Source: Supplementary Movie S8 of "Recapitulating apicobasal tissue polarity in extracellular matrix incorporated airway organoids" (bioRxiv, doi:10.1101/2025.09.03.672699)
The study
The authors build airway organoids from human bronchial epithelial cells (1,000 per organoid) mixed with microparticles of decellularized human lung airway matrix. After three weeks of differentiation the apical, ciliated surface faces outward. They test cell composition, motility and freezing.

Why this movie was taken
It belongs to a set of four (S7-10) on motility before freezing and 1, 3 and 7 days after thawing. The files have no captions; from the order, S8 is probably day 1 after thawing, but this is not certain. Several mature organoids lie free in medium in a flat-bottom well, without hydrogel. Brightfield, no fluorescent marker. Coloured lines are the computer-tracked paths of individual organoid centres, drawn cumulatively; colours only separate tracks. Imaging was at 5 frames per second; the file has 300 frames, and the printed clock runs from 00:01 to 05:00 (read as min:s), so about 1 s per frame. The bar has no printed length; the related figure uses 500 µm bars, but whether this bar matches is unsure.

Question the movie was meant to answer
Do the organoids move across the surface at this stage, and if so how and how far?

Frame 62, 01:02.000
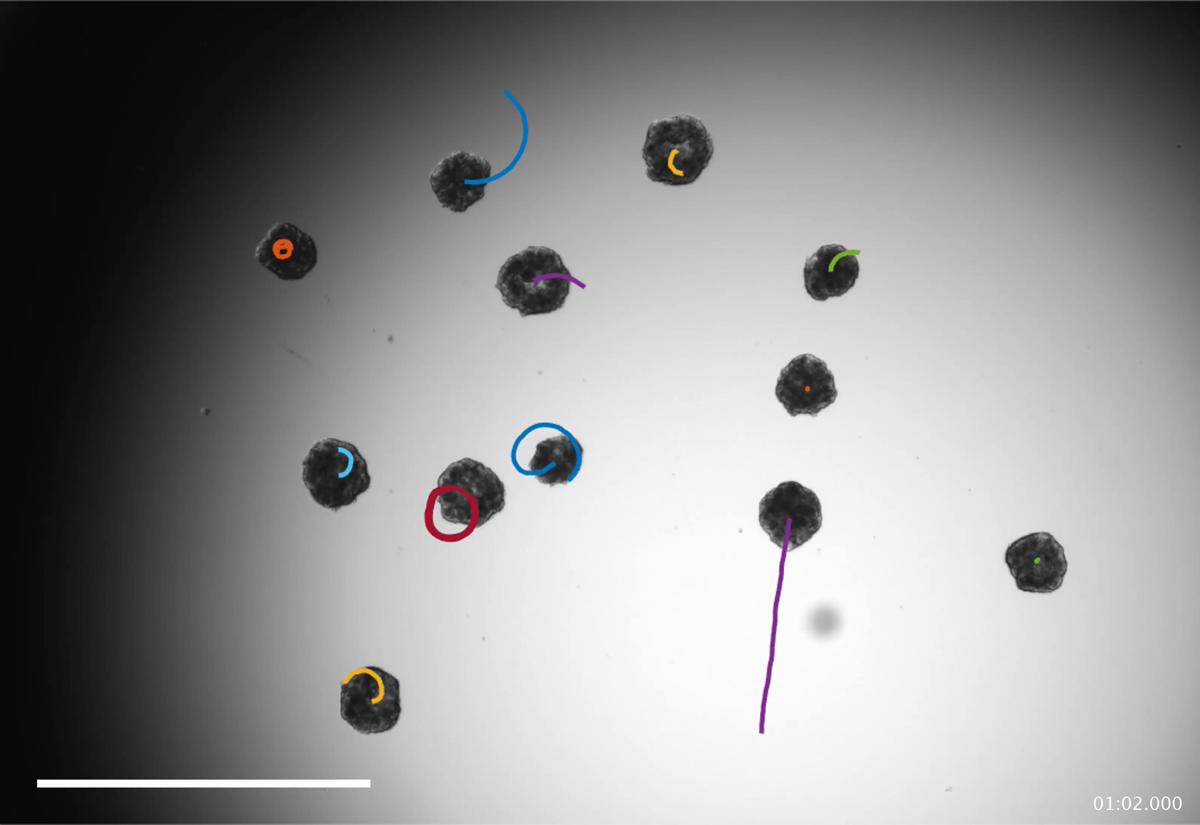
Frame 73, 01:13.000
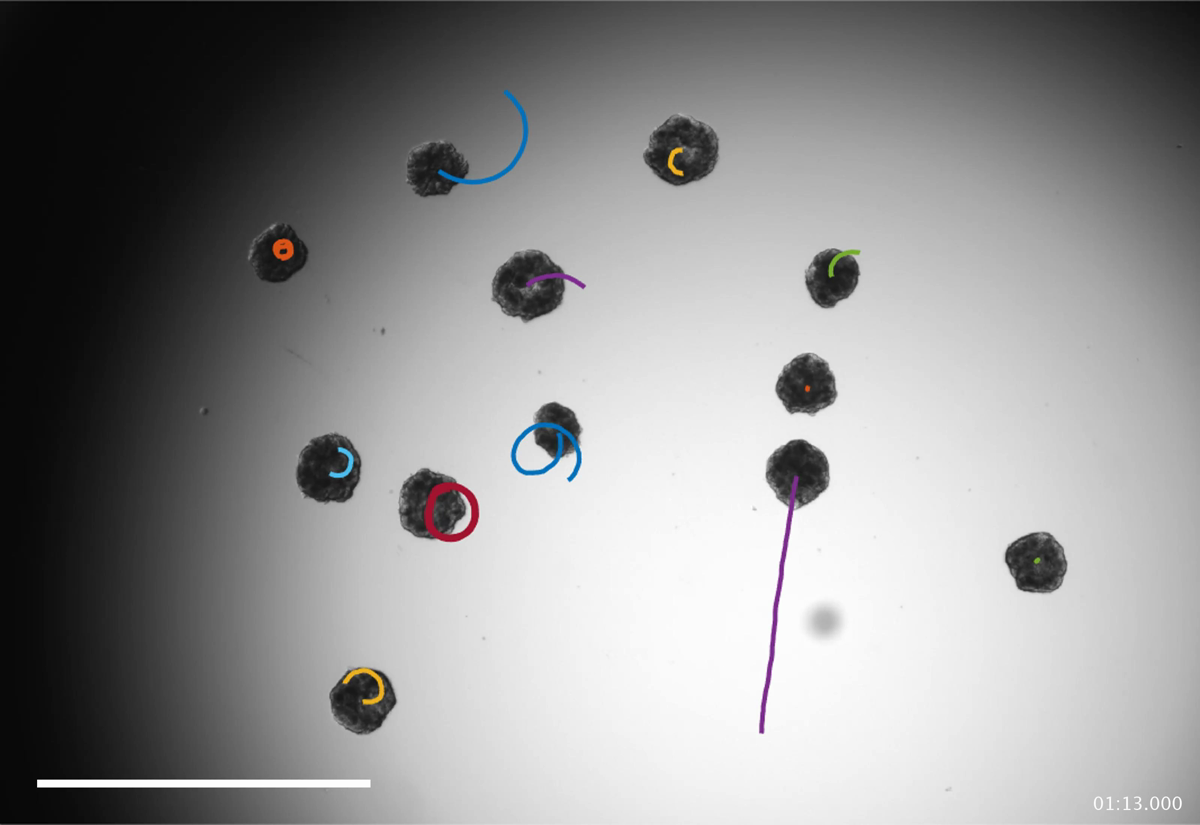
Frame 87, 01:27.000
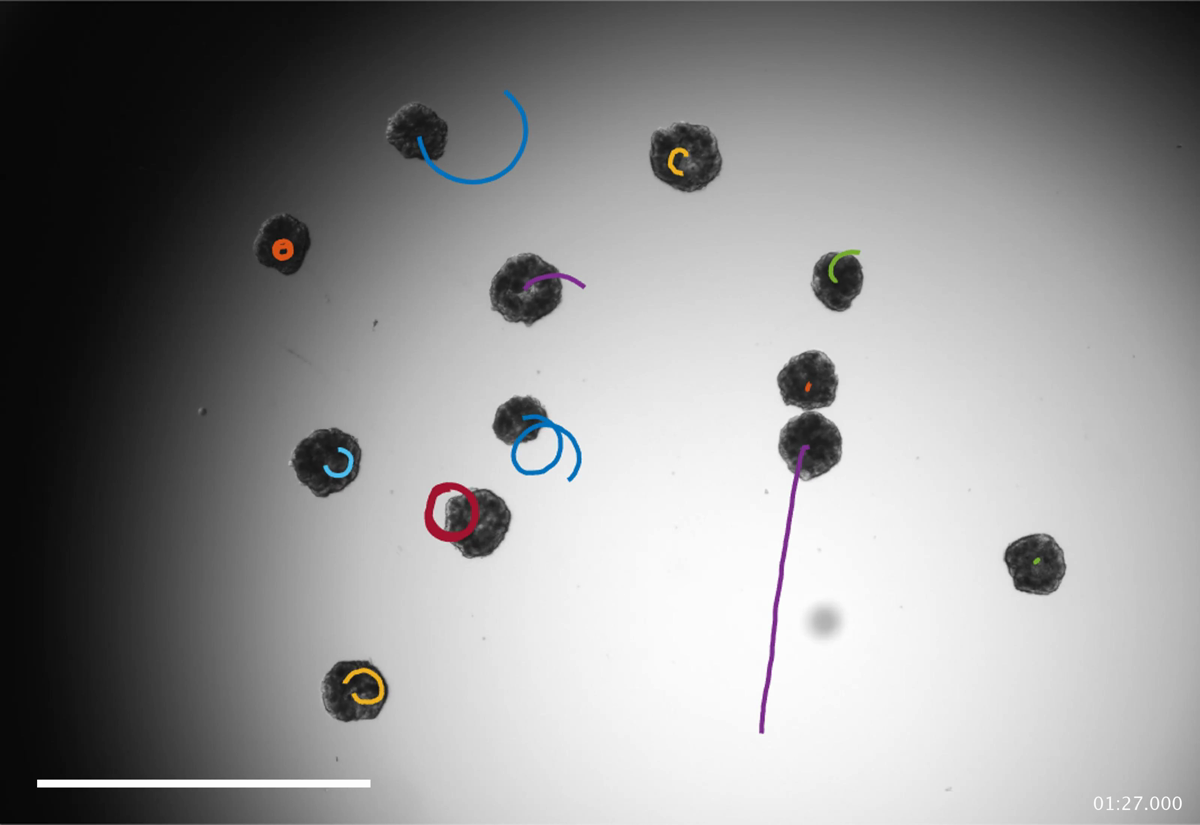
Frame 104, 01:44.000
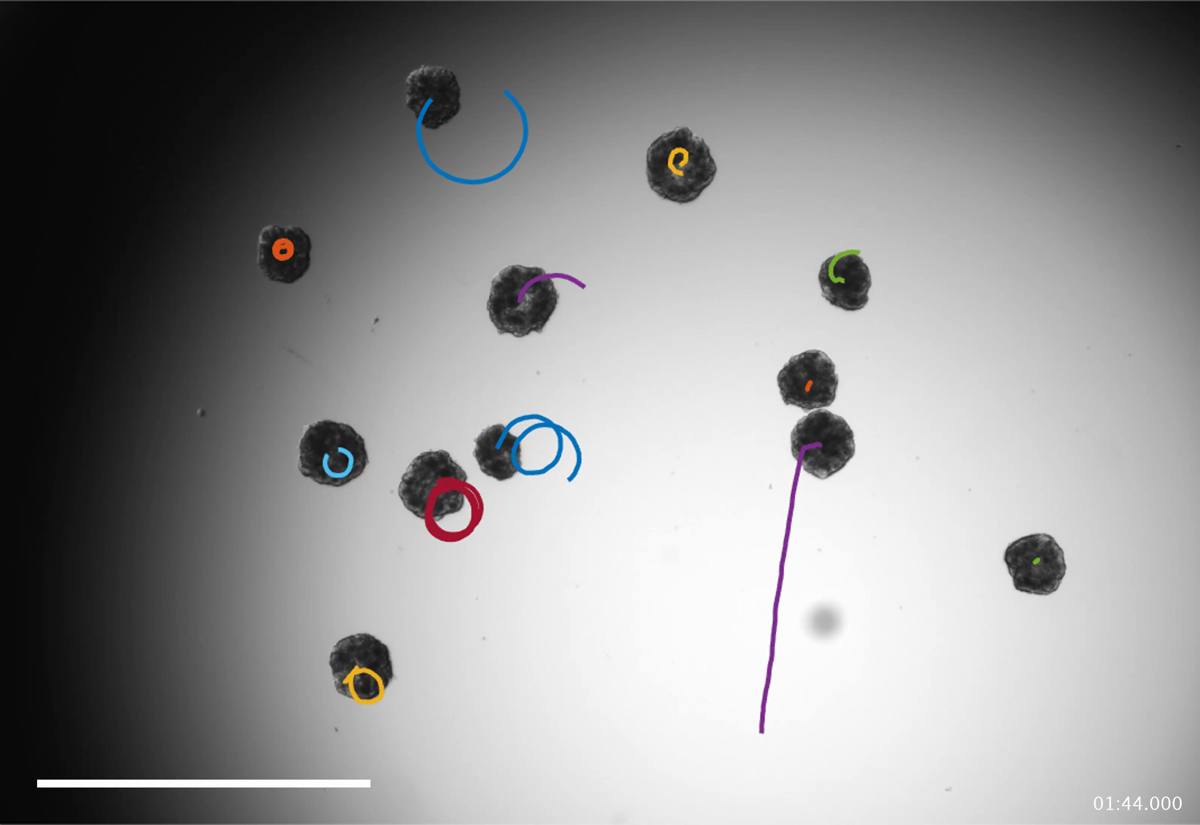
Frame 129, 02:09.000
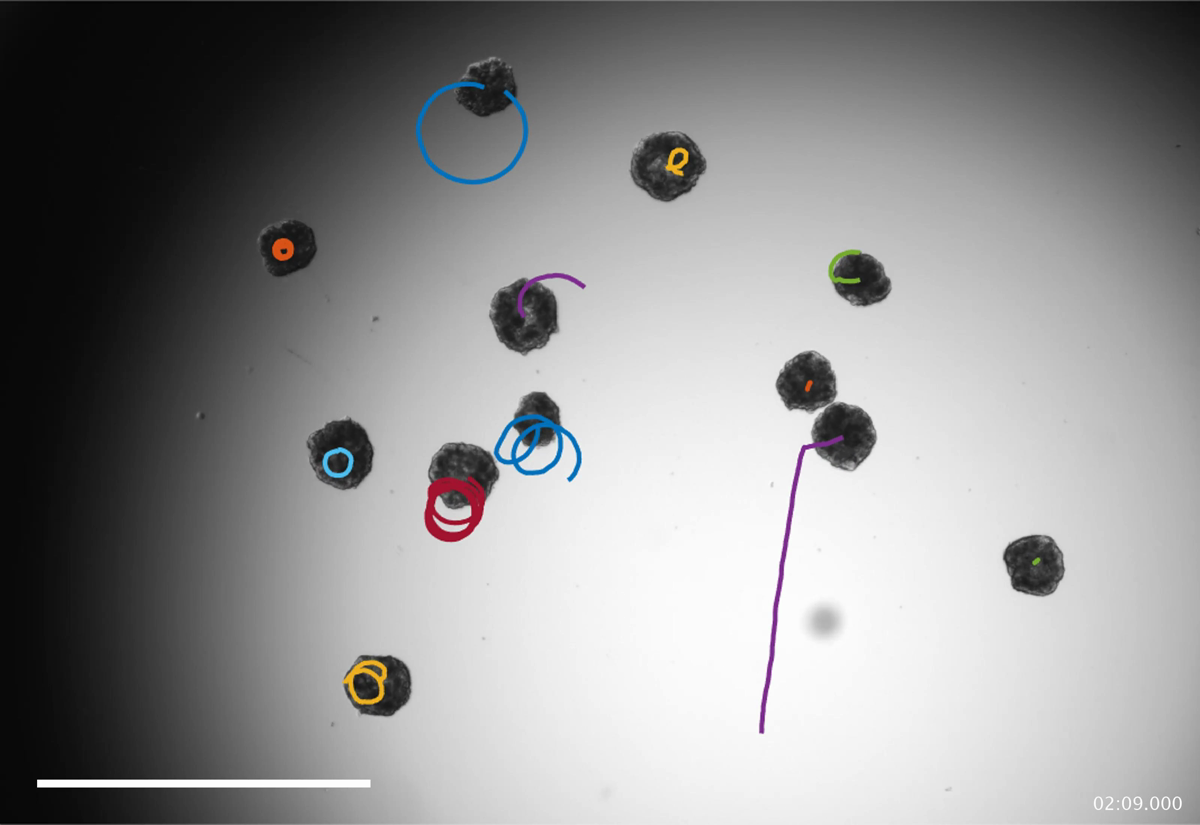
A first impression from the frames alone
The smallest organoid's circles march around the fastest one's orbit in the same rotational sense. The smallest organoid does not repeat its circle as the dark-corner organoid does. Its successive loops form a chain. The loop centres start to the right of and above the fastest organoid's orbit, pass over the top, and end on its left by about frames 231-248. The drift therefore looks more like a counterclockwise revolution around the orbit than a straight approach, and the fastest also circles counterclockwise. The notes treat each close pass as a separate deflection. The chain suggests one organised effect: an orbiting ciliated tissue may act on average as a vortex or rotating paddle that carries a neighbour around itself before capture. The geometry is seen in the tracks. The vortex is inference, and repeated rim contacts could give the same net drift.

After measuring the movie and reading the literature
A circling organoid drifts around a spinning neighbour
In one pair of ciliated lung organoids, the smaller, itself swimming in circles, drifted about a fifth of a turn around its faster-spinning neighbour before the two stuck together, and one speck of debris moved around that neighbour in the same direction; whether stirred fluid causes the drift is untested.

What is untested comes first. No flow measurement, opposite-handed pair, recording of the small organoid alone, or contact model was available, so the cause of the march is open. The claim concerns one pair in one movie.

Two ciliated airway organoids left of centre both circle counterclockwise. The larger, R, laps every 33 frames; the smallest, S, every 59. Each body turns at about the rate its heading turns, so each is a circle swimmer whose thrust is fixed in the body.

The reader said that S's loops march around R's orbit. Measured, S's lap centre moves from 33 to 106 degrees about R's orbit centre between frames 30 and 246, staying 98-113 px away until frame 210 and then falling in. The drift is mainly tangential in 8 of 8 windows. Two corrections apply. The revolution is about 75 degrees, and until frame 212 a straight line fits better than a circle centred on R (3.1 against 5.2 px). And a chain of loops is not special: in the other movies 10 of 13 organoids circling without a close neighbour drift over half a loop radius per lap, and one in this movie drifts as much as S.

One speck of debris favours a neighbour effect. It travels counterclockwise about the same centre, 113 degrees in 254 frames, comes inward, and wiggles with R's period, not S's. R therefore probably stirs the fluid in its own sense. S drifts before any contact, at 0.38 px per frame, so contact alone does not explain the march. Contact does matter: in 3 of 3 near touches S's spin drops, once reversing, and about a third of its tangential residual comes from 23 near-contact frames.

Against the vortex: a constant drift fits S's far-field motion better, S's residual hardly decays with distance, the speck at first turns more slowly than S, and debris around organoids in S7 and S9 matches their sense in only 8 of 13 tracks. I put the stirring account at about even odds.

The source plots these tracks in Fig. 6I and reports mean velocity; the passages read do not discuss pairs. Its supplementary PDF was not opened. The physics is known: micro-rotors near a wall orbit each other and lose spin when close (PMC10336088). What remains is one possible example in human ciliated tissue. The next test is tracer beads around isolated organoids and around pairs of both handedness.

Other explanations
1. Intrinsic or substrate drift of S, with the pair geometry incidental, plus contacts that bend it late (about 35%). For: 10 of 13 isolated circlers elsewhere drift over half a loop radius per lap; in this movie the bottom-left organoid drifts 1.05 loop radii per lap with nearest gap 87 px, the same as S (1.05); constant drift fits the far frames best. Against: it leaves the speck's path unexplained, and the drift direction turns from about 145 to 175 deg as S passes over R, though near contacts fall in that interval.
2. Contact only (about 10%). For: about a third of the tangential residual falls in 23 near-contact frames. Against: 0.38 px/frame drift before any contact. No contact model was simulated.
3. Whole-field drift or stage motion (under 3%): two other organoids move only 0.06-0.12 px/frame and some specks barely move.
4. Tracking artefact (under 2%): independent disc and mass-centroid tracks of S agree to a median of 0.8 px (maximum 15.7 px), and the authors' own overlay shows the same chain.

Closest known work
Nearest opened: PMC10336088 (passages read). Light-driven micro-rotors near a wall; neighbours orbit each other by mutual advection, and each slows its spin by up to 35% when close. Same: orbiting near a surface and spin loss at close range. Differs: external drive, micrometre beads, no self-propulsion, no capture. Left as new: only one example of such behaviour in a pair of human ciliated organoids, with one debris track. It lists Drescher 2009 (dancing Volvox) and Tan 2022 (living chiral crystals) among its references; neither was found by search or opened, so other biological cases are likely closer than this one.
PMC10811512 Anthrobots (passages read): airway-cell spheroids with circular, linear and curvilinear paths, and collisions mentioned. The passages returned show no pair hydrodynamics.
PMC10300678 (squirmers near walls), PMC5829160 (bound orbits of model microswimmers), PMC6336149 (circle swimmers among obstacles): seen in search only, not opened.

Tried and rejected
Position shifts between successive gap maxima were dropped: their 66-frame spacing differs from S's lap of about 59, so phase slip inflates them. Vortex fits of 1/d and 1/d2 form did not beat constant drift over all far frames; in f6-85 vortex plus radial flow only equalled it (0.198 against 0.197). Debris circulation as a general rule failed: 8 of 13 tracks in S7 and S9. In S8, around organoids other than R, 11 of 13 tracks turning 10 deg or more agree in sense, but most lie at 40-47 px, at the organoid rim, and may be rim or attached material, so they are not counted as support. A second, out-of-focus particle above R moved left and outward; it lies at another height and is not used. The first speck tracker lost its target and was replaced; the speck is faint (contrast about 0.02). One batch run returned no output and was redone. Body-orientation frames with failed matches (about f121-129, f190-192) were interpolated.

